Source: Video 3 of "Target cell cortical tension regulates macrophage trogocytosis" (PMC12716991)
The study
Macrophages can engulf an antibody-coated target whole (phagocytosis) or take small bites of its surface (trogocytosis). The authors study how the physical properties of the target relate to what the macrophage does, using cultured cells and giant unilamellar vesicles (GUVs), which are membrane-only cell mimics.

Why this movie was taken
It is one of the tests in which the tension of a single GUV is changed while a macrophage touches it. A micropipette applies suction at the start and the suction is released part way through. The label at top left gives membrane tension (1.7 mN/m in the first frame, 0.05 mN/m in the last). Green: macrophage (CellTracker Green in the cytosol, LifeAct-GFP for actin). Magenta: GUV, coated with AlexaFluor 647 anti-biotin antibody; the GUV lipids also carry a rhodamine dye, and which dye is displayed is not stated. The macrophages are probably mouse RAW 264.7 cells. Confocal, single panel, 17 frames, printed clock 0 to 544 s. No scale bar.

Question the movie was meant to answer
Does the macrophage's interaction with the GUV change when membrane tension is lowered, and if so, how and when?

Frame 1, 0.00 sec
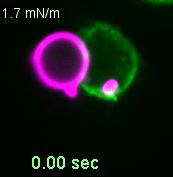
The macrophage is touching a target that has only a lipid membrane and antibody: the GUV has no cytoskeleton and cannot respond actively. Anti-biotin IgG on its surface should engage the macrophage's Fc receptors, which in other work signal through Src-family kinases and Syk to drive actin assembly at the contact. That actin can push a cup around the whole target or help pull off a small piece. Biting requires the target membrane to bend and finally split, and tension resists this. For a simple bilayer, the force to draw out a tube scales with the square root of tension, so the planned drop from 1.7 to 0.05 mN/m should make it roughly six-fold easier.

At present the GUV is taut and nearly circular, and the macrophage is pressed against one side, where the two signals overlap. Cell margins reach the edges of the contact, but the cell encloses only a minority of the GUV outline, so any cup is shallow. The short GUV protrusion beside the contact may be membrane drawn into the unseen pipette or an attached vesicle; one frame cannot tell. The macrophage also holds a compact GUV-labelled body near its cortex, probably earlier uptake, which must not be counted as a response to the tension drop.

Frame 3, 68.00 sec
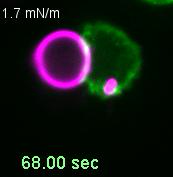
The macrophage is strengthening its contact with the taut GUV, probably by assembling actin there, without yet engulfing or biting it. Macrophage signal along the contact rises by about half between 0 and 68 s while the cell as a whole stays equally bright, and it is strongest near one edge. LifeAct-GFP would report filaments gathering there, as expected downstream of Fc receptors binding IgG, although CellTracker shares the channel and cytoplasm pressed against the GUV could add to it. The cell margins stay where they were, covering roughly a third of the outline. The GUV remains nearly round, flattened toward the cell by no more than about 5% of its radius, so recognition and a cortical response appear to proceed at 1.7 mN/m while the membrane resists large deformation.

The GUV protrusion is gone by 34 s. It may have retracted, detached or left the focal plane; no new GUV-labelled body appears in the macrophage, so this is not evidence of a bite. Its loss under unchanged tension makes a steadily aspirated tongue less likely. The earlier internal body only shifts and turns near the cortex.

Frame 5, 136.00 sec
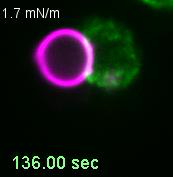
The macrophage is remodelling its contact with the still-taut GUV without enclosing it. Signal falls along the whole contact at 102 s and then recovers by 136 s, mostly at the second edge, which becomes as bright as the first; the first edge never goes dark. So my earlier "strengthening" reads better as fluctuating recruitment, probably local actin assembly and disassembly if LifeAct-GFP dominates. At 136 s two bright edges flank a dimmer middle. The plane could be cutting a ring of actin around the contact margin, but a single slice cannot show that.

The first small GUV-labelled feature on the macrophage side appears in this interval: a faint finger near the first edge at 102 s, weaker at 136 s, when a small corner forms on the GUV at the newly bright edge. These may be short tethers or local pulls on the membrane, although out-of-focus membrane is possible, and neither is a separated piece. The GUV is no flatter along the contact than at 68 s, and the cell margins gain little ground around it.

The earlier internal body shrinks and nearly fades while the macrophage cortex becomes less crisp, so it more probably moved out of focus than was digested within about a minute.

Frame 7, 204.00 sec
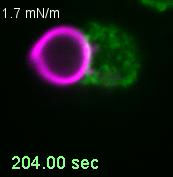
The macrophage holds both bright edges of its contact until 170 s and then loses much of that signal, still without clear progress toward engulfing or biting the taut GUV. At 170 s the patch at the second edge includes a bright wedge of cortex just outside the GUV. By 204 s signal has fallen by almost half at both edges but little in the middle, so the edges no longer stand out. Local actin disassembly would do this, although the blurrier GUV rim and macrophage suggest a focus change contributes.

The GUV-labelled features on the macrophage side become clearer. The corner seen at 136 s is a small point at 170 s and a speck at 204 s, and a second speck lies near the first edge, somewhat closer to the contact centre than the finger seen at 102 s. Features staying near the same two places suggest membrane tethers or small pulled-out folds more than random debris. They could still be out-of-focus membrane, and none is a clearly separated piece.

The GUV also tapers increasingly at the pole facing away from the macrophage. Nothing labelled pulls there, so this is probably where the unseen pipette holds it, rather than a macrophage response.

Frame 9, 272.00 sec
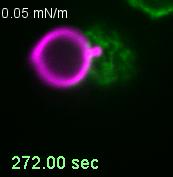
The macrophage is now drawing a knob of GUV membrane into itself, a probable early step in trogocytosis, but the knob is still attached and no bite has been completed. A faint stalk with a small head is already visible at 238 s, while the label still reads 1.7 mN/m, close to one of the specks at 204 s; that speck was therefore more likely a tether than stray out-of-focus membrane. The other speck fades by 238 s and is gone by 272 s. By 272 s, with tension at 0.05 mN/m, the surviving protrusion is much brighter and thicker but only a little longer.

So tension release probably did not start this protrusion, but may have let more membrane flow into it, since a slack bilayer costs less to bend and pull. Focus could add to the brightening. Actin pulling or squeezing is plausible, yet macrophage signal forms no clear collar at the neck and weakens along the contact, partly because the cell looks blurred.

The macrophage also sends a thin, faint lip along the GUV beyond one edge of the contact, from 238 s, so this too begins before the label changes. It adds only about 15-20 degrees of the outline, while the opposite margin falls back, so it is a weak one-sided extension and not an advancing phagocytic cup.

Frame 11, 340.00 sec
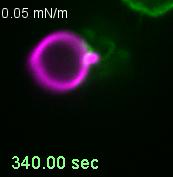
The macrophage is now concentrating its own material at the base of the knob, the place where a bite would have to be severed, but the knob is still joined to the GUV. Macrophage signal overlaps the base by 306 s and persists at 340 s, with a short strip running along the adjacent GUV surface. The bright knob tip shows little of it, which argues against simple dye bleed-through. This is probably LifeAct-GFP reporting local actin at the neck, the recruitment I could not see at 272 s. It could squeeze the neck or anchor the pull, though cytoplasm packed there remains possible.

Low tension has not produced rapid extension: the knob becomes stubbier and its neck less distinct, so constriction is not yet evident. The thin lip on the other side of the contact is still present at 306 s and is shorter at 340 s, so it does not grow into a cup in this plane. The rest of the macrophage dims strongly while its neighbour stays bright, so bleaching is unlikely; the cell has probably moved partly out of the focal plane, and its full margins can no longer be judged.

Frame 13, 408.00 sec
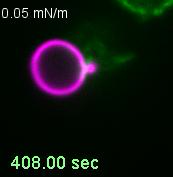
The macrophage now holds a more bite-like bud of GUV membrane: a small head on a cone-shaped base, still joined to the vesicle. The stubby knob narrows to a slimmer stalk with a faint head by 374 s, then shows a clearer bead at 408 s. The waist behind the bead is only about a tenth narrower than the bead itself, so the neck is suggested more than resolved. Macrophage signal stays beside the neck, somewhat stronger on one flank, and overlaps the cone and nearby rim more than the head. Local actin may therefore be squeezing the neck or anchoring the cone, but no complete ring shows. A slack bilayer under a point-like pull also forms a cone and neck without active constriction, and sharper GUV focus may simply reveal a shape that was blurred before.

The bud has not lengthened and moves with the GUV, so it remains tethered. At 0.05 mN/m the macrophage is neither drawing membrane in quickly nor visibly advancing a cup.

The GUV's far-side taper largely disappears as its rim sharpens, so that earlier shape may have been partly a focus effect rather than the pipette's grip.

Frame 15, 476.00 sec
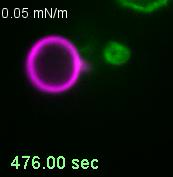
The macrophage appears to be losing its hold on the bud, or the bud is leaving view; a completed bite is still not shown. At 442 s the bead becomes a dimmer, less distinct head on a cone, with macrophage signal still overlapping the base. By 476 s only a faint stub remains and that overlap is largely gone. If LifeAct-GFP dominated it, local actin has probably disassembled, letting the membrane relax back into the GUV. Severing could also remove the head, but no separate GUV-labelled piece is visible. The GUV rim is only slightly softer, yet the bud is several times smaller than the vesicle, so a small focus shift could hide the bud while hardly changing the rim. The GUV shifts, but the neighbouring macrophage seems to move the same way, so this is not good evidence that the vesicle is being pushed off or released.

Farther from the GUV, the faint macrophage streak forks and then becomes a rounded, filled profile. This is probably a lobe, ruffle or bleb of the same cell entering the plane. It carries no clear GUV label, so it is neither a phagocytic cup nor evidence of swallowed membrane.

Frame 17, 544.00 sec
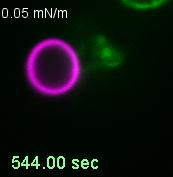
The GUV has lost the last visible trace of the bud, so the movie ends without a demonstrable bite or engulfment. The faint stub shrinks to a slight corner by 510 s, and the rim is smooth by 544 s. A released bilayer stub should relax within seconds, so this slow loss suggests a gradually weakening pull or a bud drifting out of focus. The GUV's outline has also become about 5% smaller in radius since 374 s, as expected if the plane slid away from its equator, which favours drift, though a real loss of visible membrane is not excluded. Nor is severing, but no detached GUV-labelled piece appears in the macrophage.

The macrophage lobe changes from a rounded profile to an irregular one with a bright spot, probably cortical remodelling or a new optical slice. Only faint macrophage haze reaches the GUV, with no cup.

Overall, lower tension coincided with a thicker bud and macrophage signal at its base, consistent with easier membrane deformation and trogocytosis-like pulling. The protrusion began before the label changed, however, and one cell with drifting focus cannot prove that tension caused it.

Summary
The macrophage probably grips the GUV through Fc receptors bound to anti-biotin IgG, and actin supplies the force; in other work, RAW macrophages needed actin assembly to bite antibody-coated B cells [PMC3022012]. The GUV is a passive bilayer that resists through tension and bending stiffness. At 1.7 mN/m (0–238 s) the macrophage holds a broad contact over about a third of the outline. Its signal there rises by about half by 68 s, dips at 102 s, brightens again at both edges by 136 s and fades by 204 s. This fits local actin turnover, though cytosolic dye and focus contribute. Faint GUV-labelled features appear on the macrophage side from 102 s, at two places by 136–204 s, and one site near the contact centre carries a thin stalk with a head at 238 s. A faint macrophage lip then extends 15–20 degrees along the GUV at one edge (238–306 s), but no cup follows.

By 272 s, at 0.05 mN/m, the stalk is a bright knob reaching into the cell. Macrophage signal overlaps its base at 306–340 s, and by 408 s the GUV carries a small bead on a cone, with a slight waist. The bud then fades (442–476 s), and the rim is smooth by 544 s. Retraction, loss of focus or unseen severing could explain this ending; no detached piece is visible.

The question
The movie answers this partly. After the label drops to 0.05 mN/m, between 238 and 272 s, the interaction looks different: a shallow contact with small specks and one thin stalk gives way to a thick knob (272 s) and then a beaded bud (408 s). That is consistent with a slacker membrane being easier to pull and bend, and it resembles an early stage of trogocytosis. In other experiments, macrophages shifted from engulfing toward pushing and biting GUVs as GUV tension decreased [PMC12873970]. However, specks are visible from 102 s and the stalk at 238 s under the old label, so lower tension may have enlarged the protrusion rather than started it. Neither a completed bite nor whole engulfment is shown. The high-tension phase is also short: in a companion movie where tension is raised to 3.68 mN/m, obvious spreading over the GUV takes more than 200 s, so lack of engulfment here by 238 s says little. With one pair, drifting focus and no constant-tension control, cause is not established.

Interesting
1. The macrophage appears to start tethers at high tension (specks from 102 s, stalk at 238 s). Adhesion and actin may begin pulling regardless of tension, which would then limit how much membrane follows. Confidence is moderate, because the exact release time is unknown and the specks are faint. Test: log pipette pressure, image in 3D, and hold control GUVs at 1.7 mN/m.

2. Macrophage signal lies more on one flank of the neck and its base (340–408 s), with no complete ring. One-sided pulling or anchoring may shape the bud more than a contractile collar does. Confidence is low from a single plane. Test: fast volumetric imaging of LifeAct without CellTracker, plus Arp2/3 or myosin II inhibition.

3. The macrophage already holds a compact GUV-labelled body at 0 s. It may be an earlier bite or a swallowed small vesicle, and prior uptake could alter later responses. Confidence is moderate that it is internal, low on its origin. Test: image from first contact and use a pH-sensitive label.

